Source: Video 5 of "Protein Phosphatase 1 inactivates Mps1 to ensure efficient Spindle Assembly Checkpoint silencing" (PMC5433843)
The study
The authors deplete or mutate proteins in cultured Drosophila S2 cells and ask how PP1 (PP1-87B in flies) and Mps1 influence the checkpoint, kinetochore-microtubule attachment and progress through mitosis.

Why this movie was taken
It is the PP1-87B RNAi case of a microtubule turnover test, inducible speckle imaging. A short pulse of speckled laser light (about 200-500 ms) bleaches a pattern of bright and dark spots into GFP-α-tubulin, and the pattern is then followed over time. The target is a metaphase spindle. Green is GFP-α-tubulin (microtubules); red is CID-mCherry (centromere/kinetochore reference). Single panel, 512 x 512 pixels. Intervals between frames vary; no clock is visible in the frames seen. No scale given.

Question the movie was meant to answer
How does the bleached pattern on the spindle behave over time in a cell lacking PP1-87B?

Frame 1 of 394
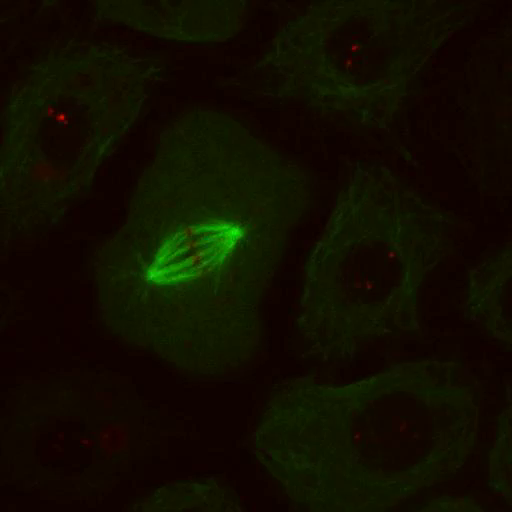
This Drosophila S2 cell has built a bipolar metaphase spindle. Its GFP-α-tubulin bundles converge on two focused poles, with sparse astral microtubules outside them, and CID-mCherry marks centromeres gathered at the equator. Many bundles end near these centromeres, so they are probably kinetochore fibres, mixed with interpolar microtubules. The rest of the cytoplasm holds only diffuse tubulin, the soluble pool that feeds the spindle, whereas the interphase neighbours keep fine cytoplasmic networks around nuclei with a few clustered centromere spots.

A spindle of steady length is still being rebuilt. In S2 cells, known poleward flux adds tubulin at kinetochore plus ends and removes it near the poles, while dynamic microtubules also grow and collapse. Speckle bleaching separates these: marks moving poleward would report flux, and marks fading in place would report turnover. PP1 generally opposes Aurora B at kinetochores, so losing PP1-87B might destabilise attachments and hasten turnover, though it also affects Mps1 and the checkpoint.

No speckle pattern interrupts the bundles, so this is probably the pre-bleach state. The spindle is well formed and its centromeres are aligned despite the RNAi, but one frame cannot show attachment stability, checkpoint status or how complete the depletion is.

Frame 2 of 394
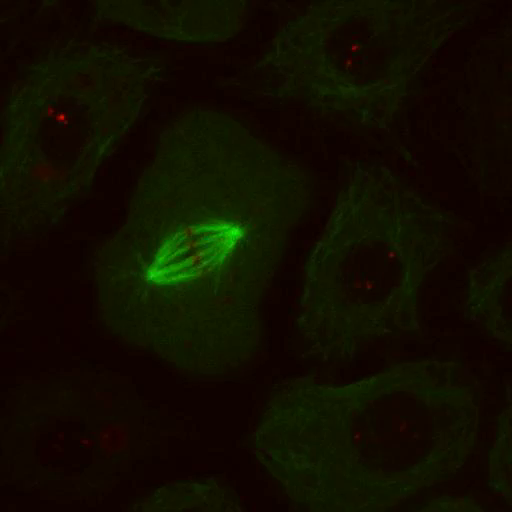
The spindle shows no change because this is still the same exposure: the opening frames hold one image, so no time passes between them. The GFP-α-tubulin bundles, both poles and the CID-mCherry centromeres at the equator are simply shown again, in the pre-bleach state with no speckle pattern on the fibres.

Stillness here therefore carries no information about stability. A living metaphase spindle with tubulin labelled evenly along each bundle would also hide its own renewal, since subunits added at one end and lost at the other leave a fibre looking the same. Flux and turnover can be seen only once bleaching marks the lattice, so nothing can be said yet about how losing PP1-87B affects attachments.

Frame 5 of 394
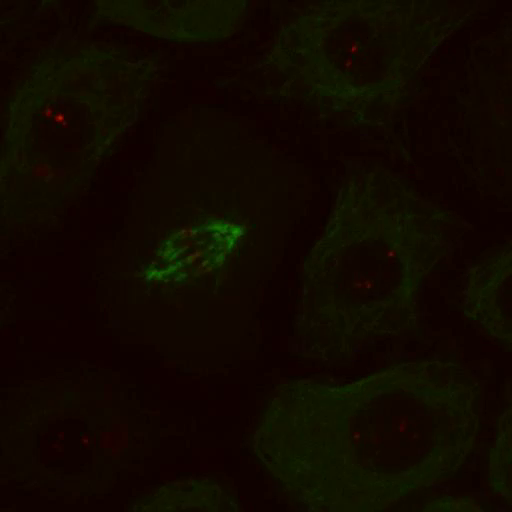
The spindle now carries the speckle marks: its GFP-α-tubulin bundles, continuous before, are broken into bright and dark patches. This confirms that the earlier frames were pre-bleach. The microtubules have probably not depolymerised, because the spindle keeps its length and outline and its CID-mCherry centromeres stay near the equator. The laser most likely silenced GFP on subunits still in the lattice.

The cell's diffuse cytoplasmic tubulin has also gone nearly dark, while neighbouring cells keep much of theirs. Soluble dimers diffuse quickly, so dark and bright ones probably mixed and spread the loss through the cell. New polymer will therefore be built largely from dim tubulin, and the surviving bright patches mainly trace older lattice: poleward flux should carry them toward the poles, and catastrophe should erase them.

Patches are brightest near the poles, where fibres converge, and weak around the equator. One patterned frame cannot separate the pulse's imprint from early turnover, nor show an effect of PP1-87B loss.

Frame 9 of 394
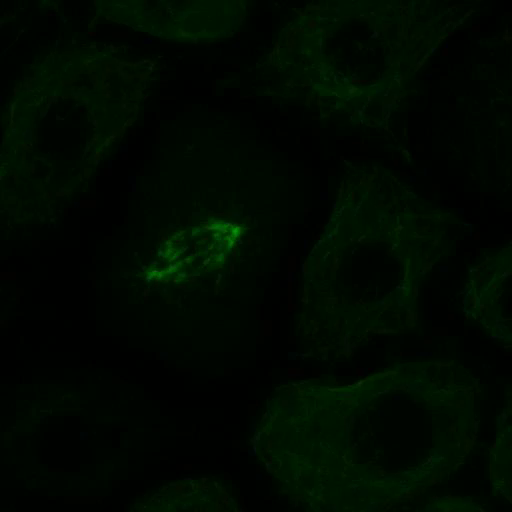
The spindle has hardly begun to alter its mark: the pattern of bright and dark GFP-α-tubulin patches is almost exactly the one the laser left. This is only the next exposure after bleaching. Patch contrast, spindle signal and the bright fibre ends at the poles are unchanged, and the interphase neighbours have not dimmed. The mark is therefore an imprint in the lattice and not a product of fast depolymerisation, and turnover and poleward flux are both too slow to show over this one interval.

This makes a good starting state. From here, bright subunits lost by catastrophe and replaced from the mostly bleached pool would fade and blur the patches in place, while flux would carry them toward the poles.

The spindle keeps its length and two focused poles. CID-mCherry vanishes from every cell at once, interphase neighbours included, so that channel was most likely not recorded from here on, and centromere alignment cannot be judged.

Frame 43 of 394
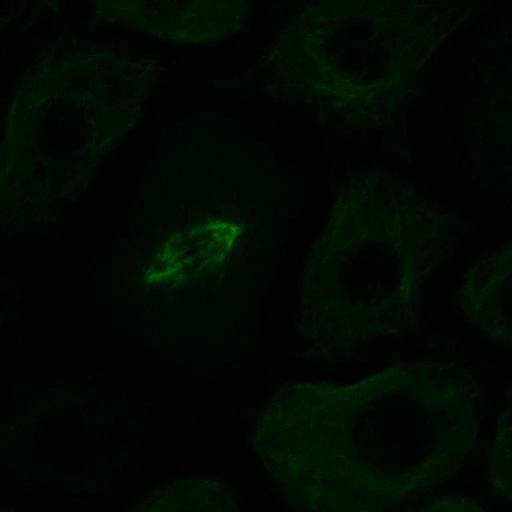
The spindle is slowly exchanging tubulin but still carries most of its mark. The GFP-α-tubulin patches are recognisably those left by the laser, yet their edges have gradually softened and some neighbours have joined along the bundles. Spindle signal falls by only about 4%, with the brighter pole fading most. The interphase neighbours do not dim, so bleaching by imaging is not the cause. More likely, short-lived microtubules shed bright subunits into the soluble pool and regrow from its mostly dark tubulin; the cell's cytoplasm brightens slightly, as that would predict.

The marks may also be starting to move. The patterns in the two half-spindles drift apart by about 1.5% of spindle length, slightly more than the poles do. Poleward flux would do this (about 0.9 μm/min in control S2 cells, PMC5448806), but the excess is still very small. CID-mCherry is absent, so I cannot assign these fibres to kinetochores, and without the control their turnover cannot be linked to PP1-87B loss.

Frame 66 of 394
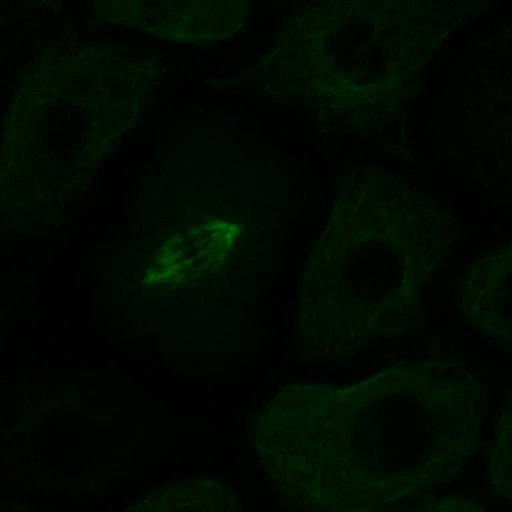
The spindle keeps replacing its marked lattice, and the speckle pattern loses contrast faster than before, though its main patches can still be recognised. GFP-α-tubulin fades mainly at the pole that was brightest, where fine fibres now fan into the half-spindle; the other pole stays about as bright. Bright subunits are probably being lost and diluted into the mostly dark soluble pool, so regrown polymer is more uniform. The interphase neighbours do not fade and the mitotic cell's cytoplasm brightens a little, which argues against bleaching by imaging.

The remaining pattern also moves. Since the first exposures after bleaching, the marks in the two half-spindles have drifted apart by about 2.5% of spindle length while the poles have not separated, so the lattice has probably slid slowly poleward as poleward flux would carry it. Fading is the larger effect. A steady spindle length means assembly and disassembly are close to balanced. A darker gap persists across part of the equator, possibly where chromosomes interrupt opposing kinetochore fibres. There is no sign of anaphase, but whether the checkpoint is holding the cell cannot be judged.

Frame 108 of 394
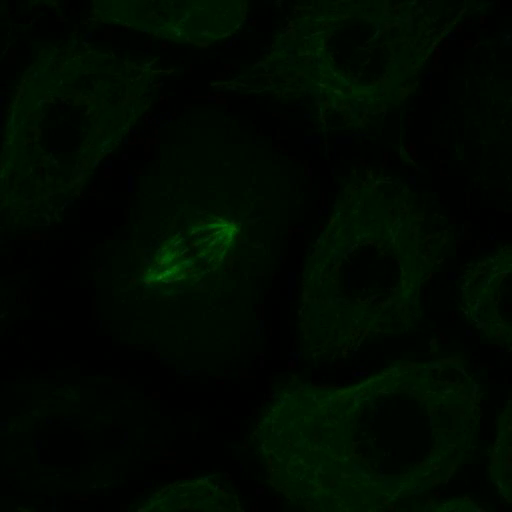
The spindle now looks like a set of separate fibres rather than a patched lattice. In one half-spindle, GFP-α-tubulin gradually resolves into a few smooth bundles converging on a sharp pole, with dark spaces between them, and the material along its outer edge thins. These are probably kinetochore fibres: short-lived microtubules between them would lose their bright subunits to the dim pool first, while bundled, longer-lived microtubules keep or regain more signal. A small focus change could also sharpen the bundles.

The other half still carries a bright stretch part-way to the equator. It can be followed back without a break to a patch left by the laser, so it is probably surviving lattice, and it has crept slightly nearer its pole. That fits slow poleward flux, although the step over this interval is only about 2% of spindle length. The poles draw together by a few percent at most and the equatorial gap persists, consistent with continued metaphase. Spindle signal falls by about another 10%, so exchange has not clearly slowed, and unequal frame intervals prevent a rate estimate.

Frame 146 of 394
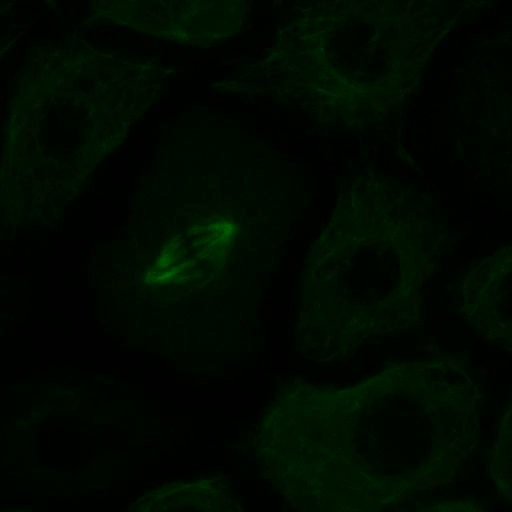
The spindle stays in a metaphase-like steady state, still exchanging tubulin with no visible change in size. Its poles keep the same separation and the dark equatorial gap remains, so there is no sign of anaphase.

In the half-spindle that had sharp, separate fibres, the GFP-α-tubulin bundles have softened again, especially along one outer edge, and the pole looks blunter. Slight tilting or focus drift is the likeliest cause, so the earlier sharpening is weaker evidence for selective loss of short-lived microtubules than I suggested. Genuine rearrangement of bundles near the pole could add to it.

In the other half, the bright stretch part-way to the equator has become more compact and has moved nearer its pole, by roughly 2-3% of spindle length, without dimming. It shifts as one patch rather than being trimmed at its equatorial end, which fits poleward flux of older lattice, though a bundle changing depth could mimic part of it. Overall brightness falls little. How PP1-87B loss affects flux or turnover still needs the control.

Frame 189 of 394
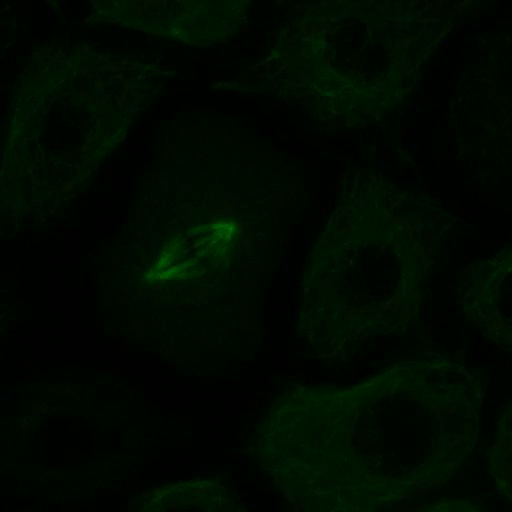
The spindle keeps its size while the last distinct mark moves and blurs. In the half-spindle with the compact bright stretch, that patch continues toward its pole, by another 3-4% of spindle length, as it lengthens into a smoother bundle tapering toward the pole. Slow poleward flux explains this steady approach best: kinetochore fibres would add tubulin near the equator and lose it near the pole, carrying older lattice along. However, the patch now lies where this bundle was brightest before bleaching, so recovery toward the normal density profile could contribute. GFP-α-tubulin at this pole dims, as removal of older lattice at minus ends would do, but so could a small tilt of the pole.

In the opposite half, separate fibres fan from a sharper pole again. Because this look has come and gone, it probably reflects changing focus or small fibre movements rather than progressive loss between fibres. Pole separation and the dark equatorial gap persist, so the spindle still shows no anaphase, and its assembly and loss remain balanced.

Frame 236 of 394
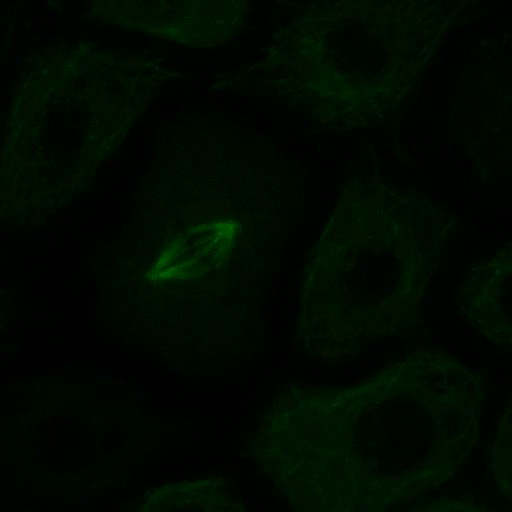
The spindle stays in a metaphase-like steady state, but its two halves now look better connected. GFP-α-tubulin runs almost unbroken from pole to pole along one outer edge, where the fibres previously faded near the equator, and thin fibres in one half reach farther inward. Recovery of tubulin signal in bleached stretches, or antiparallel interpolar microtubules growing past the chromosomes, could do this. A change of focal plane is at least as likely, since the interphase neighbours' networks also look slightly different over the interval.

The equatorial gap is therefore less fixed than my earlier notes implied: it narrows to a dark core inside the spindle, possibly where chromosomes sit, although they are not labelled. Pole separation is unchanged and both poles stay focused, so there is no sign of anaphase elongation. The fibres are now fairly even, and little of the original pattern remains to report flux or PP1-87B-dependent turnover.

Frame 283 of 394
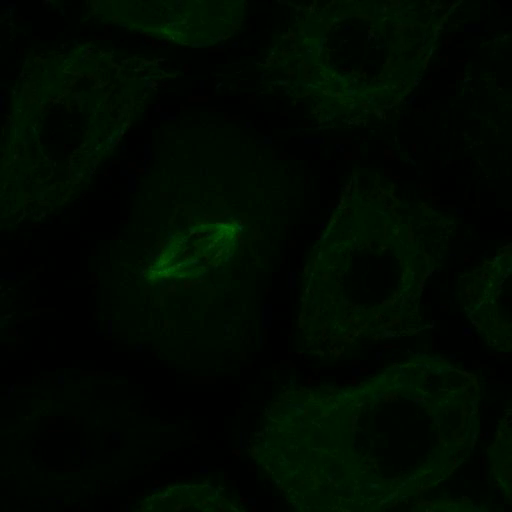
The spindle holds its metaphase-like steady state: both poles stay focused at the same separation and the dark equatorial core persists, with no sign of anaphase. What changes is how its fibres are arranged. In one half, the GFP-α-tubulin bundles divide more clearly into separate groups that meet at the pole. In the other, the fine inner fibres gradually blur into a broader, dimmer band, and a few faint stubs, probably astral microtubules, show just beyond the pole.

Bundles splaying and rejoining as microtubules turn over could do this, but a slight roll of the spindle or focus drift fits as well, since the two halves change in opposite ways. The nearly unbroken outer edge has become patchier near the equator, so its earlier continuity is weak evidence for growing interpolar microtubules.

Overall signal falls only slightly. A stable outline built from exchanging subunits remains the best reading, but with no trackable mark left, it adds nothing on flux or PP1-87B loss.

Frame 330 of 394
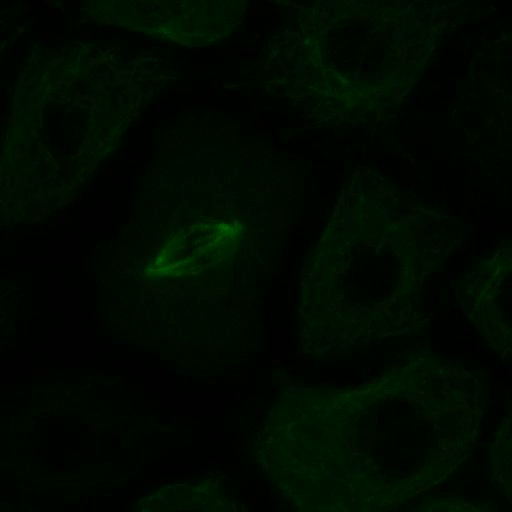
The spindle keeps its metaphase-like steady state while its fibres settle into a slimmer, more closed outline. The GFP-α-tubulin bundles that had divided into separate groups in one half lie closer together again. In the other half, the broad dim band gradually draws into a narrower bundle running toward the equator, so the two halves nearly join along both outer edges. Motors and crosslinkers can zip neighbouring fibres together like this, but a slight roll of the spindle would look the same, and its axis does turn by a few degrees. Because the splitting I described last time has reversed, it was probably not a lasting loss of bundling.

The dark core persists between the fibres, both poles stay focused, and their separation is essentially unchanged, so anaphase has still not begun. Brightness barely falls, which fits exchange with a pool of nearly constant labelling, but no mark is left to measure it.

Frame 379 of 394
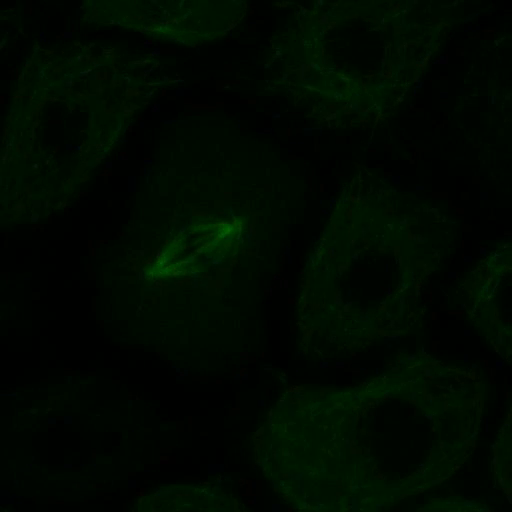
The spindle probably still renews its fibres without changing size: both poles stay focused at nearly the same separation and there is no sign of anaphase. Its GFP-α-tubulin bundles become smoother, and one inner bundle gradually stands out from one pole, running inward past the equator and dividing the dark core into narrow gaps. This could be an interpolar bundle, or opposing kinetochore fibres overlapping in projection. Without CID-mCherry I cannot tell which, and a slight roll of the spindle could also expose it. The outer bundle along the opposite half dims, as either bundle rearrangement or that roll would produce.

Signal hardly falls, and the fibres carry no recognisable speckles. The erased pattern, set against a persistent outline, supports tubulin turnover in a maintained spindle. The patch that crept poleward earlier is the evidence for flux, and nothing now marks the lattice well enough to extend it: the bright stretch near that pole stays where it is. Whether losing PP1-87B changed either rate needs the control and timed measurements.

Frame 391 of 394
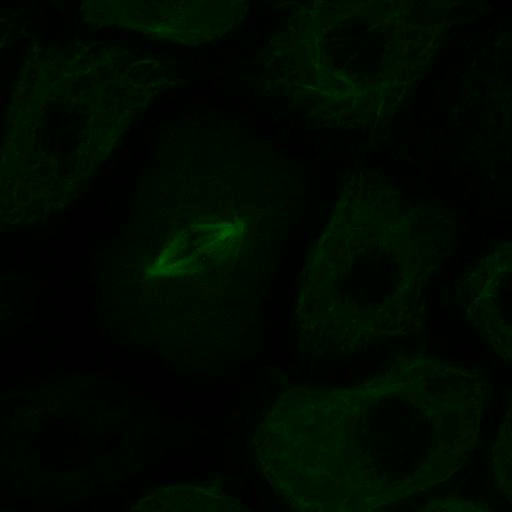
The spindle ends the recording much as before: it is still metaphase-like, with focused poles at nearly the same separation and no anaphase. In one half, an outer GFP-α-tubulin bundle becomes a straighter, more distinct fibre that stops near the equator, while the inner bundle I described crossing the equator thins there. That makes a continuous interpolar bundle less likely than opposing kinetochore fibres overlapping in projection. Small fibre movements or a change of focus could do this, and because only a few exposures separate the two views and image compression exaggerates straight edges here, the straightening itself is uncertain. In one interphase neighbour, microtubules curl into a loop, probably by buckling under motor forces.

Signal hardly falls and no speckle returns. The spindle has thus kept its form long after losing its marks, which fits balanced tubulin exchange. PP1-87B RNAi has not visibly collapsed it, but its effect on turnover rate cannot be read from this cell alone.

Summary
This Drosophila S2 cell keeps a metaphase spindle of nearly constant size while probably replacing the tubulin inside it. In frames 1-4, a single pre-bleach exposure, GFP-α-tubulin bundles run evenly to two focused poles and CID-mCherry centromeres lie at the equator. At frame 5 the laser patterns the lattice and removes most of the cell's soluble signal. The pattern is unchanged at frame 9, softens by frame 43, and loses contrast faster to about frame 66, as expected if microtubules shed bright subunits and regrow from a mostly dim pool. Meanwhile the marks creep poleward; one patch can be followed from bleaching to about frame 260-310, when it merges into the bright zone near its pole. Later, to frame 391, bundles split, close and shift, partly through focus or spindle roll. Spindle signal falls by about a third overall while neighbours hardly dim. Pole separation varies by only about 6% and no anaphase appears, so assembly and loss must be close to balanced. The file repeats each of about 92 exposures for roughly four frames, with unknown true intervals, so frame numbers give order, not rates. CID-mCherry is absent from frame 9, so later alignment is unknown.

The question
In this PP1-87B RNAi cell, the speckle pattern mainly fades and becomes even while the spindle keeps its shape, and what survives drifts slowly poleward. Frame 9 still shows the full imprint, frame 43 a softened one, frame 66 a weakened but recognisable one. Interphase neighbours do not fade over this time, which favours tubulin turnover over imaging bleach, though focus changes contribute. By frame 69 the patterns in the two half-spindles have moved apart by about 2.5% of spindle length while the poles have not. The control film shows the same fade-out over a similar number of exposures, with a similarly small drift apart of its halves. Its intervals vary too, so this excludes only a gross difference; whether PP1-87B loss speeds, slows or spares turnover needs real times and more cells.

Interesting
First, the cytoplasm of the mitotic cell brightens after bleaching, mostly by frame 66-108, regaining roughly a sixth of what it lost. The control cell does the same. Bright subunits leaving the spindle could be refilling the pool, but the whole cell's signal in this plane also rises by about 10%, so GFP photorecovery or tubulin arriving from other depths must contribute. Confidence is moderate for the rise and low for its cause. Repeating with taxol-stabilised microtubules would test it.

Second, one bright patch moves from about 30% to 18% of the pole-to-pole length from its pole (frames 9-309). Poleward flux is the likeliest cause. Because bundles are naturally brightest near where it ends up, recovery of the normal density profile could account for part of it. Confidence is moderate. Depleting KLP10A, a depolymerase implicated in flux, should stop true movement but not density recovery. Bright signal near the poles is not by itself a sign of longer-lived lattice: relative to pre-bleach density, the poles end much like the rest.

Third, no anaphase occurs through frame 391, but none is seen in the control film over the same number of exposures either. The absence therefore does not point to delayed checkpoint silencing; the recordings may be short, or light damage may delay both cells. Timing unbleached control and RNAi cells, with and without Mps1 inhibition, while following Mad1 or cyclin B, would test it.

